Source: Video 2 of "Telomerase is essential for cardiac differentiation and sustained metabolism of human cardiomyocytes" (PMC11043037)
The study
The authors use human induced pluripotent stem cells (hiPSCs) with a doxycycline-inducible CRISPRi system (dCas9-KRAB plus a guide RNA against the TERT promoter) to silence telomerase and obtain cells with shorter telomeres. They differentiate these into cardiomyocytes by switching Wnt signalling on and then off with small molecules, and compare them with untreated cells.

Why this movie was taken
It shows a culture from the doxycycline-treated, short-telomere hiPSCs at day 12 of differentiation, before any purification of cardiomyocytes. Doxycycline was stopped when differentiation began. The number of treated passages is not stated for this movie. It is brightfield, greyscale, with no fluorescent marker, in a single panel. The first and last frames show different-looking areas, so the field may change during the file. No clock or scale bar is visible in these two frames; frame interval and magnification are not given. Many frames are repeats. The file is matched to Video 2 by file order.

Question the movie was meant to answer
What does the culture look like at day 12, and which parts, if any, beat?

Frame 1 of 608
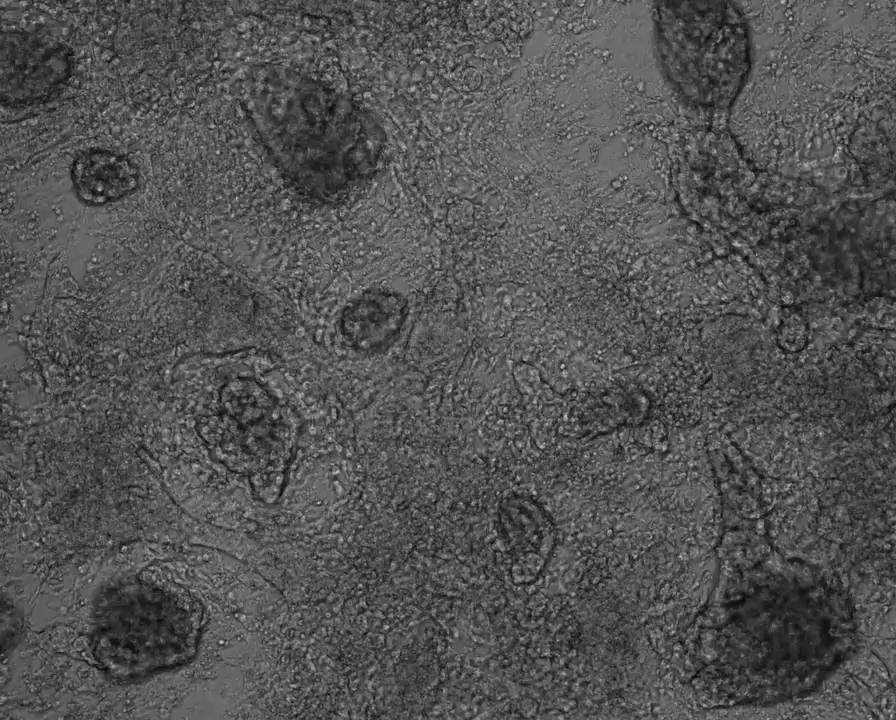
The culture is a mixed population derived from human pluripotent stem cells with previously silenced telomerase, now twelve days after being pushed toward heart muscle. In this kind of protocol, Wnt activation drives cells into mesoderm, and later Wnt inhibition steers the mesoderm toward a cardiac fate. Cardiomyocytes from other hiPSC lines usually begin beating spontaneously at around 7 to 12 days: membrane depolarization admits calcium, the sarcoplasmic reticulum releases more, sarcomeres shorten, and gap junctions spread the excitation so neighbours contract together. The movie tests whether cells that start with shorter telomeres still reach that working state, and where.

At this moment the cells have organised unevenly. Most form a crowded, granular layer, with some nearly bare substrate between patches, while others have piled into compact mounds thick enough to block transmitted light. Two larger mounds taper into multicellular strands that join them to the surrounding tissue; these are probably under tension, and could transmit pull if a mound contracts. The small round bodies scattered over the layer may be dead or detached cells, common in such differentiations. Without a marker, neither mounds nor layer can be called cardiac, and a single frame cannot show beating; rhythmic, repeated displacement would be the evidence.

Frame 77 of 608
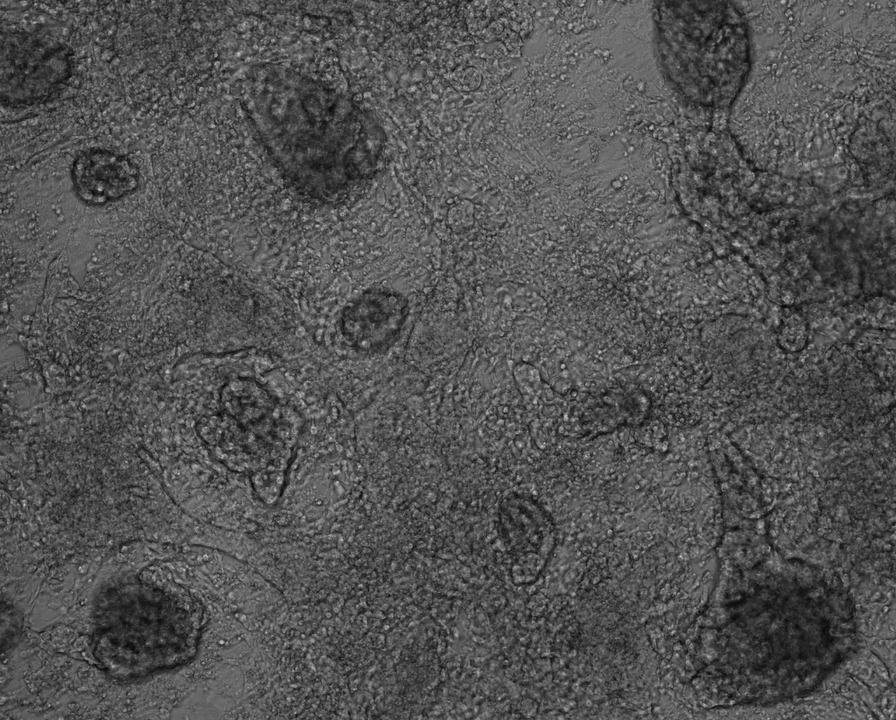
Separate parts of the culture contract and relax here, each on its own schedule. At about frame 35 a large oval mound draws its two ends inward, while a smaller mound across the field shifts weakly at the same time; near frame 49 the tapered strand and the mound it joins pull toward each other; near frame 57 the thick mass bordering the sparse substrate tightens and the oval mound attached to it by a neck moves toward it. Each pull develops within a few frames, is held briefly and recoils over roughly 10 to 20, reaching only a few percent of a mound's width, and most of the layer between stays still.

This local shortening with fast onset, slower recoil and full return fits cardiomyocyte twitches: calcium release makes sarcomeres shorten, and relaxation waits on calcium removal. In isolated hiPSC cardiomyocytes, too, relaxation usually takes longer than contraction [PMC3984432]. The staggered onsets suggest separate contractile islands with their own pacemaker cells, or slow conduction between them. The moving strand and neck show that at least these links take part in the pull. Each site has twitched only once so far, so rhythm is not yet shown, and without a marker the cardiac identity is inferred from the motion.

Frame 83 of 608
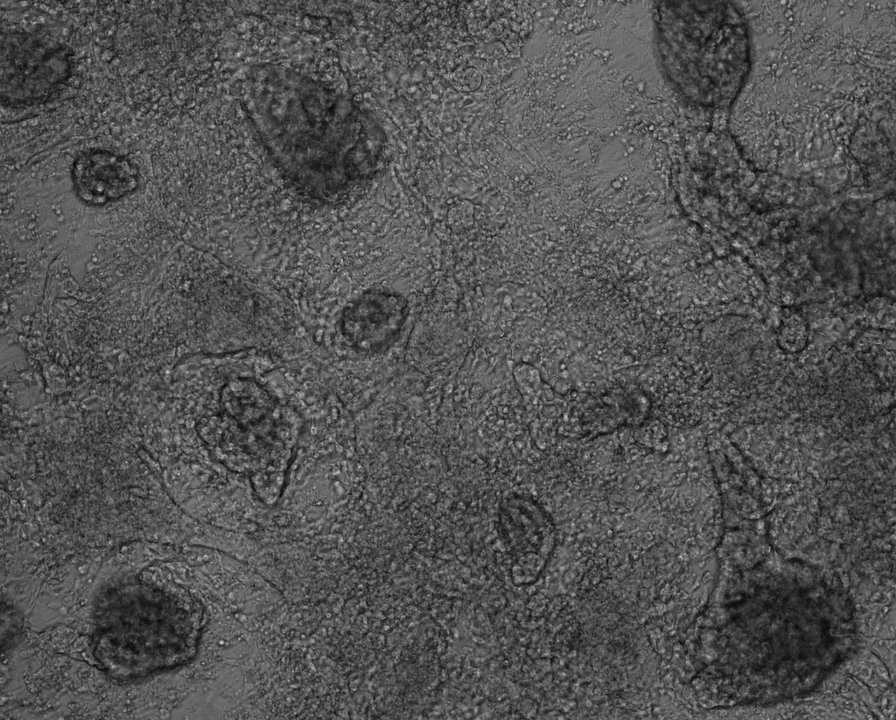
The culture is at rest over these few frames, after the contractions just seen have fully recoiled. The thick mass and its rounded bud hold their outlines, the nearby small mound keeps its position, and the tip of the strand rising from the large mound neither shortens nor recoils.

Returning to an unchanged resting shape suggests an elastic twitch rather than a lasting change of form: sarcomeres have relengthened, probably as calcium was pumped back into the reticulum, and the tissue's own stiffness has restored its outline. Cardiomyocytes in other young hiPSC cultures also spend much of each cycle relaxed, so this quiet is what an interval between beats should look like. The thin-edged bud, the neck and the strand tip remain good places to watch for another beat, because they moved with the last one.

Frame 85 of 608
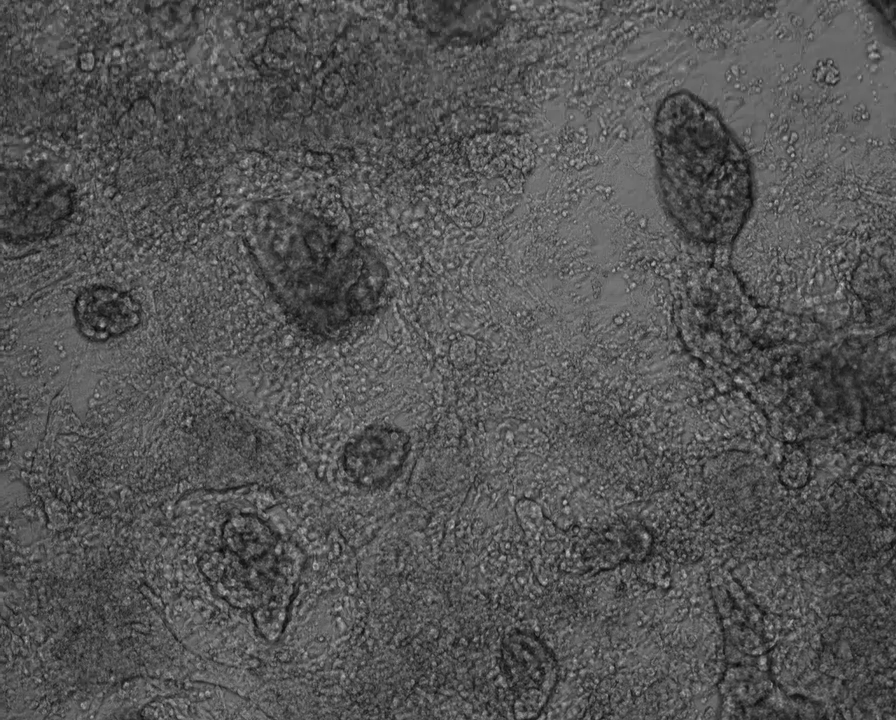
The tissue did not visibly contract here. Every mound, strand and patch of layer moved together by the same amount with its spacing unchanged, so the field was shifted over the dish. A beat would instead move one mound relative to its neighbours.

The newly exposed tissue shows how one aggregate is anchored. The oval mound beside the sparsely populated substrate is now visible whole: its far end is rounded and smooth-edged, and a narrow neck joins it to the thick mass. Its cells have probably compacted through cell–cell adhesion and cortical tension, pulling away from the substrate, although brightfield cannot show whether its underside is still attached. An attachment mainly by the neck would explain why the visible part of the oval moved toward the mass when that mass contracted earlier. Whether the oval also contains contractile cells or was only towed cannot be decided from its form, since non-cardiac cells compact this way too.

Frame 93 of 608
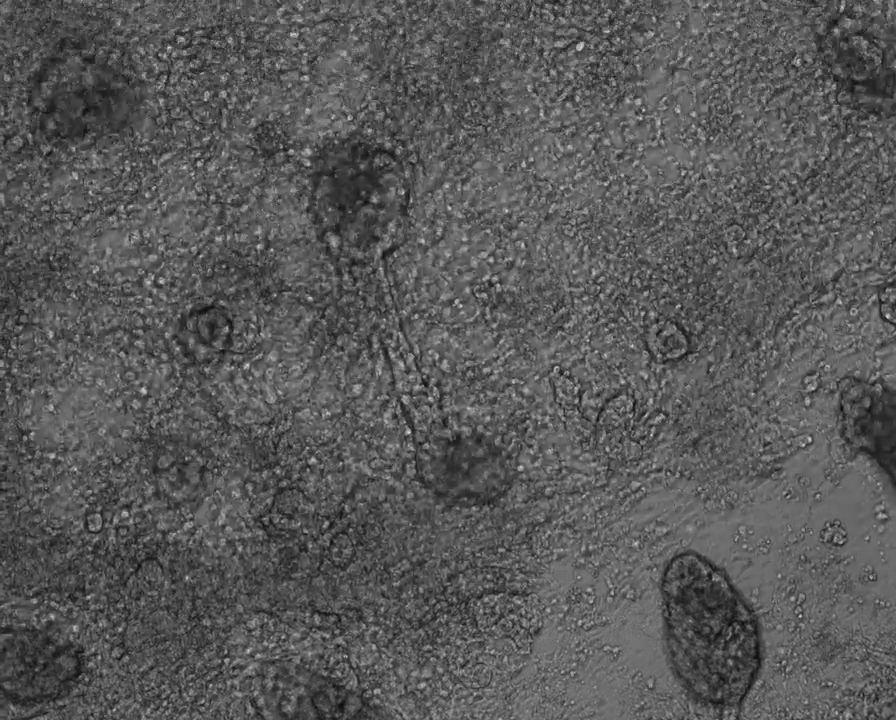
While the field was moved over the dish, a dense mass at the border of the sparse substrate probably contracted: from early in this interval it sits slightly displaced from its resting outline, and it has only begun to recoil now. The mounds beside it and the oval mound keep their spacing, so the shift belongs to that mass, though blur during the move makes the onset unclear. Contractile tissue therefore probably lies along this border as well as in the mounds seen earlier.

The newly exposed tissue also shows two dense mounds joined by a long, nearly straight multicellular cord crossing the continuous layer. Compacting mounds probably pulled on the cells between them and aligned them into this bridge, though a fold or retracted ridge of the layer could look similar. If its cells are cardiac and linked by gap junctions, the cord could also carry excitation between the mounds. In the short time both mounds are in view, the cord neither visibly shortens nor bends.

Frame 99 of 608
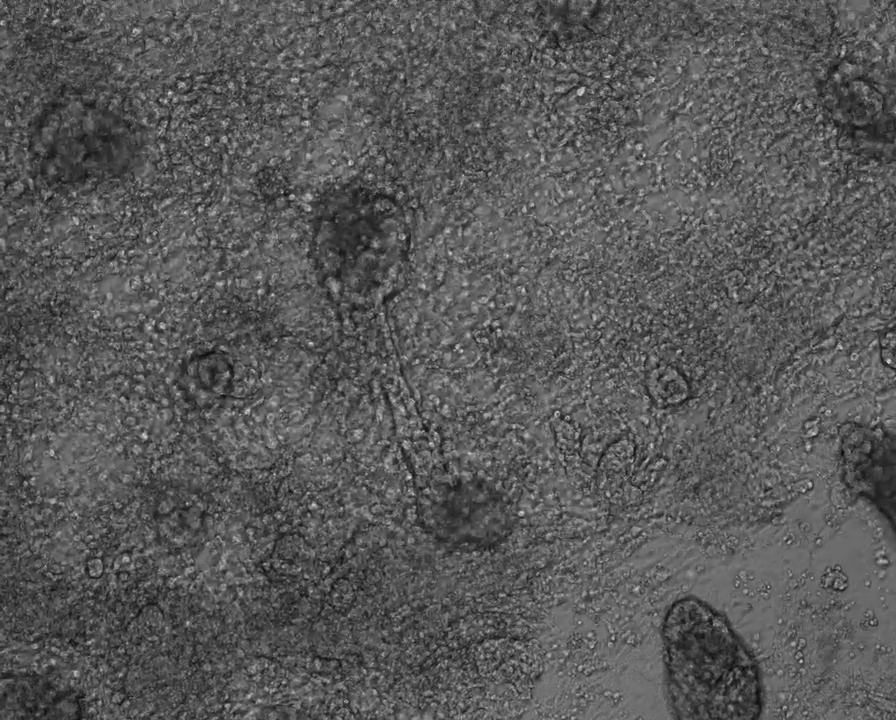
The dense mass bordering the sparse substrate is recoiling toward its resting outline, and tissue at the newly exposed far edge of the view is also slightly displaced, perhaps late in a twitch of its own. The two mounds joined by the cord, the oval mound and the layer shifted together with the field and kept their spacing, so neither corded mound visibly pulled on the other. Separate sites thus remain out of step: some relax while their neighbours rest.

Another dense mound has come partly into view at the edge of the layer, adding to the impression that cells have condensed at many separate sites rather than into one continuous contractile sheet. Between them, a small, sharply rimmed round structure within the layer keeps its shape and its distance from the neighbouring mounds. It may be a compact cell cluster or a small fluid-filled cyst, which non-cardiac epithelial cells form in other hiPSC differentiations; brightfield cannot distinguish these.

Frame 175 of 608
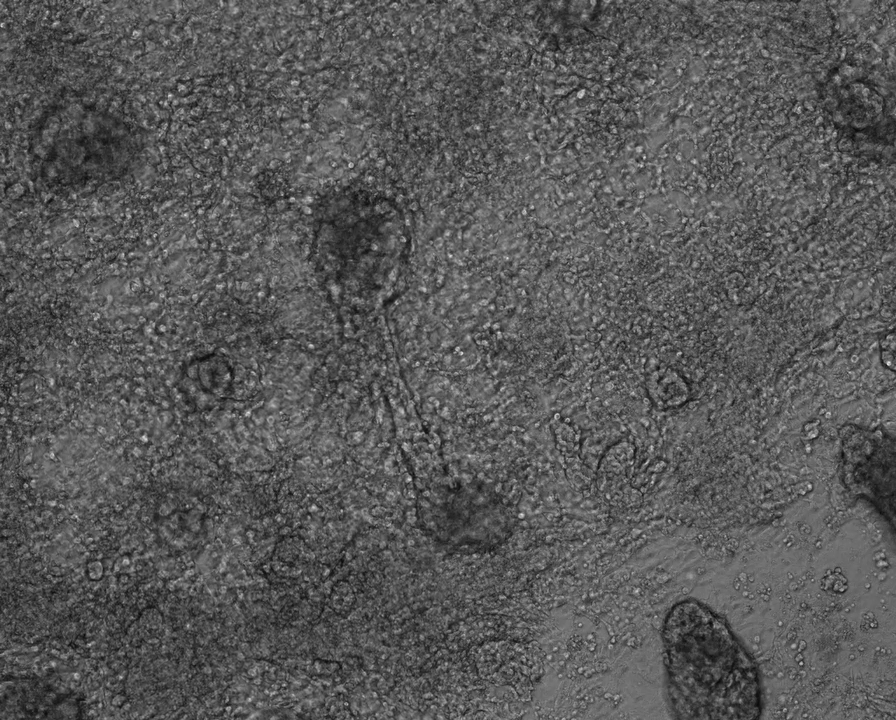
The tissue beats repeatedly here, and at several independent sites. The upper mound of the corded pair contracts at about frame 105, relaxes, and contracts again near frame 168 with almost the same pattern of movement. The large mound that twitched near frame 35 does so again near 105 and starts once more at 175, and the oval mound beside the sparse substrate, last moved at 57, pulls again at about 135. A small cluster at the substrate's border and tissue at the far edge of the view twitch in between. Repetition at one place, with recoil, is the rhythm that was missing, and makes spontaneously active cardiomyocytes the likely source.

The cord takes part: during each beat the mound's lower pole and the adjoining cord draw toward each other, and the pull fades along the cord until the far mound shows none. That end is either passive or not excited. The intervals also differ, about 63 frames for the corded mound, 70 for the large mound and 78 for the oval, so two mounds that start together near 105 are several frames apart by the next beat. Such drift points to islands that pace themselves, probably insulated by quiet, perhaps non-cardiac cells, rather than one sheet driven through gap junctions. Most of the continuous layer never moves.

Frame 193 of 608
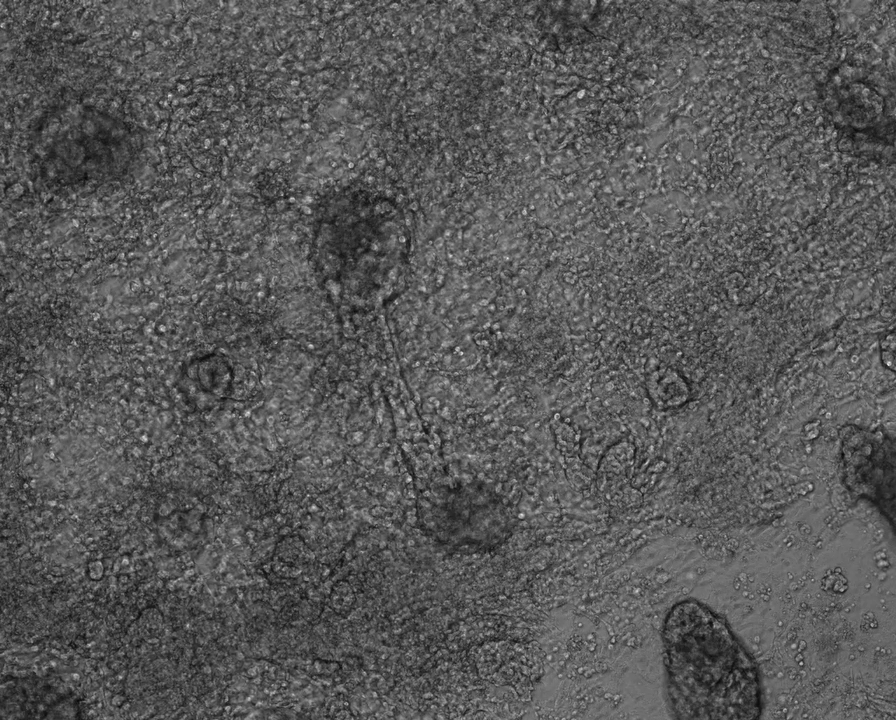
Three sites show three phases of the beat at once. The upper corded mound is relaxing from its last contraction and is back at rest by about frame 185; the large mound at the edge of the view holds its contraction and then recoils; and as it does so, the dense mass bordering the sparse substrate pulls inward abruptly near frame 186 and is still contracted now. The oval mound, the ring-like structures and most of the layer stay in place.

This strengthens the picture of separate pacemakers. The dense mass last contracted early in the field's first move, roughly 100 frames ago, and rested while the corded mound beat twice, so it runs more slowly than its neighbours. In other cardiac cultures, well-coupled tissue is captured by its fastest pacemaker; different rates side by side imply that little excitation crosses the layer between these islands. Sparse gap junctions or intervening non-cardiac cells could both cause this, and brightfield cannot tell them apart.

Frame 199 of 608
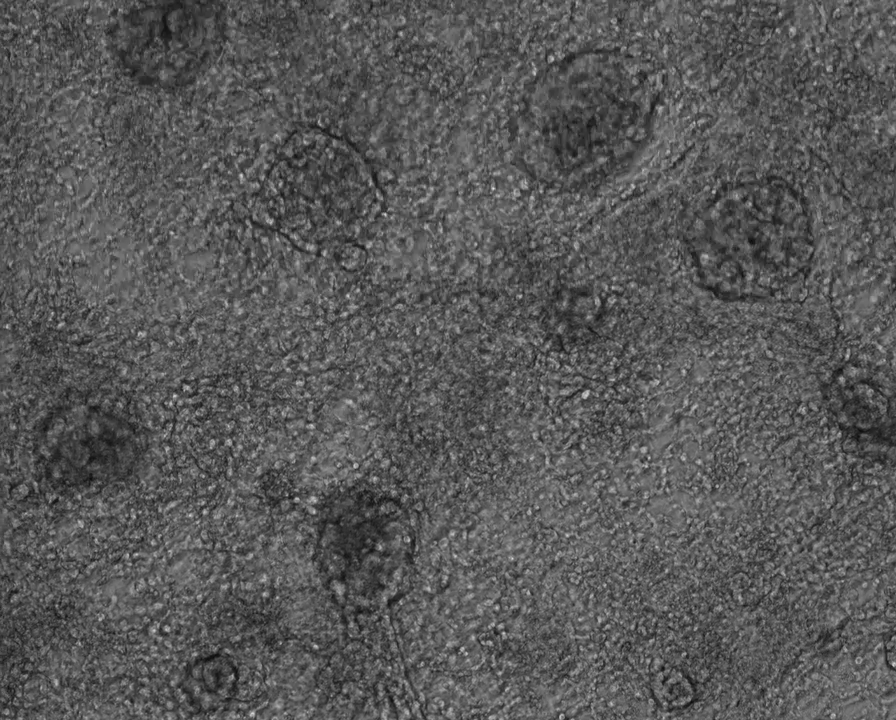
The dense mass bordering the sparse substrate begins to recoil as the field is moved over the dish, so its contraction is ending when it leaves view. The mound at the end of the cord, its neighbouring mound and the two ring-like structures kept their spacing and show no new beat, though motion smear during the move would hide a small twitch.

The newly exposed region shows how densely the cells have condensed here: several broad, rounded mounds sit within a nearly unbroken layer. Two have a sharp rim around a grainy interior that still transmits light, so they are probably looser or flatter than the dark oval mound, domed parts of the layer, or partly fluid-filled. A third is darker and more blurred, perhaps because it rises out of focus. Cells beside it form aligned streaks, which could reflect tension as the mound compacted, or simply a fold in the layer. Surrounded by continuous tissue, these mounds could pull on neighbours if they contracted, but their form does not identify them as cardiac, and they have only just come into view.

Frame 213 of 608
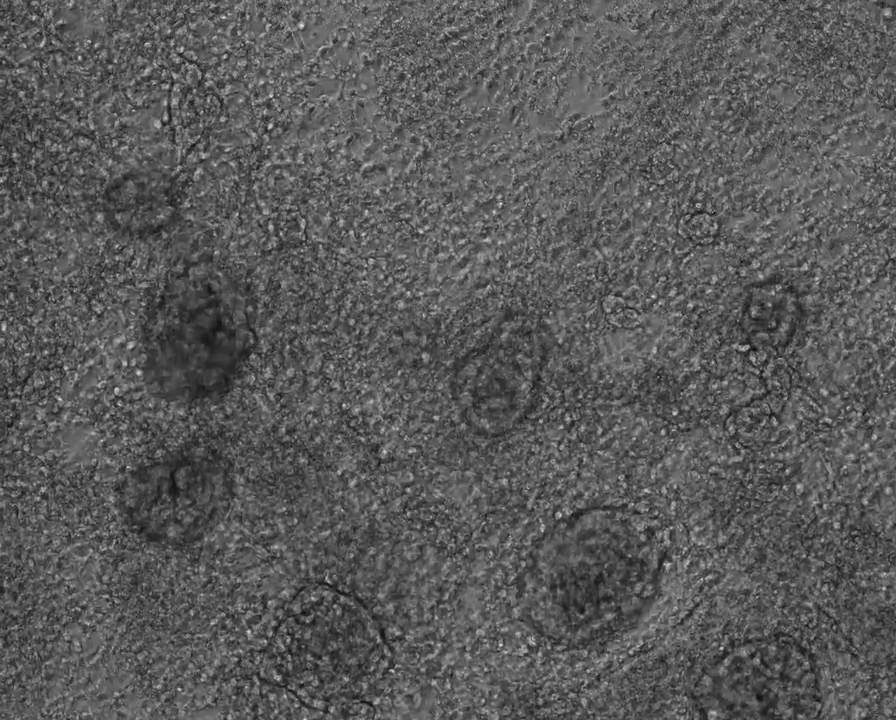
The tissue shows no beat of its own. The field was moved a long way over the dish and then drifted slightly, and the mounds kept their spacing throughout. The streaked cells beside the broad, blurred mound also kept their course, so that mound did not visibly tug on the layer; a small twitch during the fast part of the move would be missed.

The newly exposed tissue shows that condensation varies widely between neighbours. One compact, very dense mound lies in a short row between two more translucent ones, and a nearby oval body has nested rims. The dense mound is probably many cells thick, whereas the nested rims could mark a fold, a dome or a small fluid-filled cavity. Away from them the layer is thinner and more evenly spread. These could be different degrees of compaction or different cell types, and the dense mound's thickness alone does not make it cardiac. It stays still after the main move, but too briefly to exclude slow beating.

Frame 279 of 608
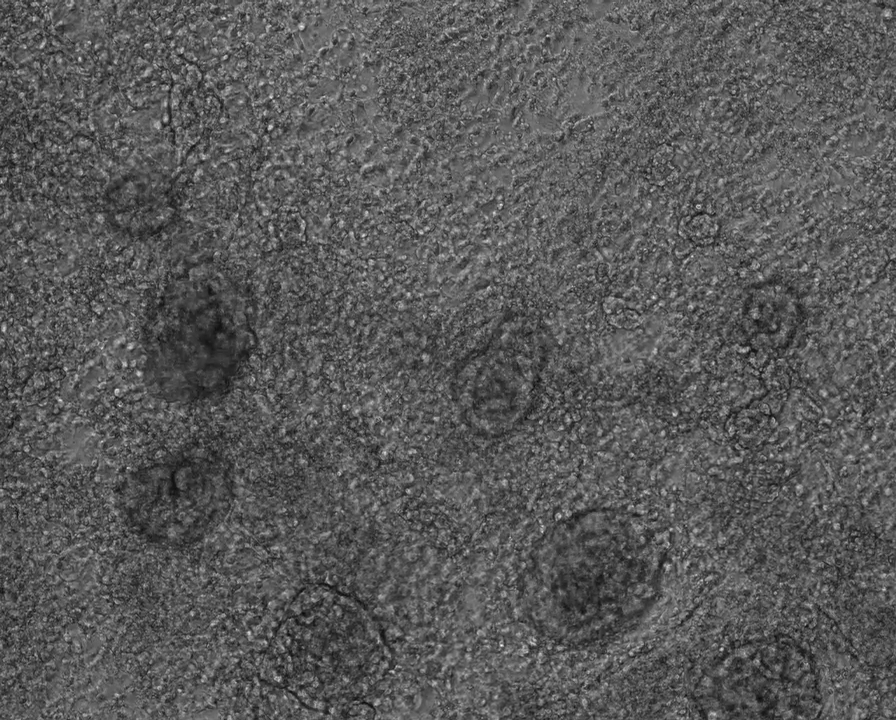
Two mounds contract in turn while the field is steady. At about frame 230 one sharply rimmed mound draws in from its margins, holds for some eight frames and is back at rest by about 247. Near frame 266 the broad mound beside the streaked cells follows with the stronger pull: tissue on its opposite sides, well out into the layer, moves toward it, and by now about half of that movement has recoiled. A small ring-like body nearby shifts a few frames after the broad mound, either with a twitch of its own or towed by it.

These are probably cardiomyocyte contractions inside individual mounds. Tissue next to the rimmed mound also twitched near frame 160 before this region came fully into view, about 70 frames earlier, so the rimmed mound may keep a rhythm similar to those seen before. The 35-frame lag between neighbouring mounds is far longer than either mound takes to shorten, which argues against one impulse spreading directly through the layer and for separately paced islands. The layer near the broad mound is pulled along, so the mound is mechanically anchored to it, yet tissue farther away stays still. The translucent, rimmed form that suggested a cyst or dome therefore does not rule out contractile cells.

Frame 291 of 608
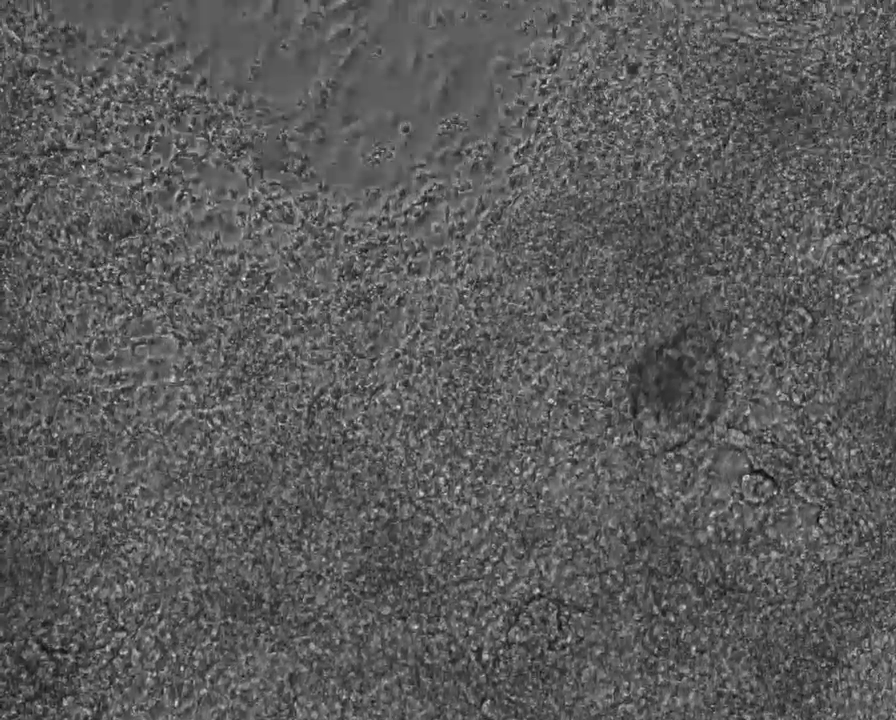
The broad mound and the small ring-like body near it were still recoiling as the field began to move quickly over the dish, and both then left view. Once the field settled, the newly exposed single mound, the small ring-like body beside it and the layer kept their outlines and spacing, so this tissue is either resting or non-contractile.

The newly exposed culture has condensed far less: a mostly flat, granular layer carries one clear mound and borders a nearly bare patch. Cells thin out raggedly toward this gap, which fits local cell loss or incomplete coverage better than a taut sheet peeling back, where a smooth or rolled edge would be expected. The mound's dense core lies to one side within a fainter rim, probably reflecting uneven thickness. The sparse cells at the gap, having few neighbours, are probably poorly placed to share excitation. The stillness is much shorter than the 60 to 100 frames between beats elsewhere, so it does not exclude beating in the mound.

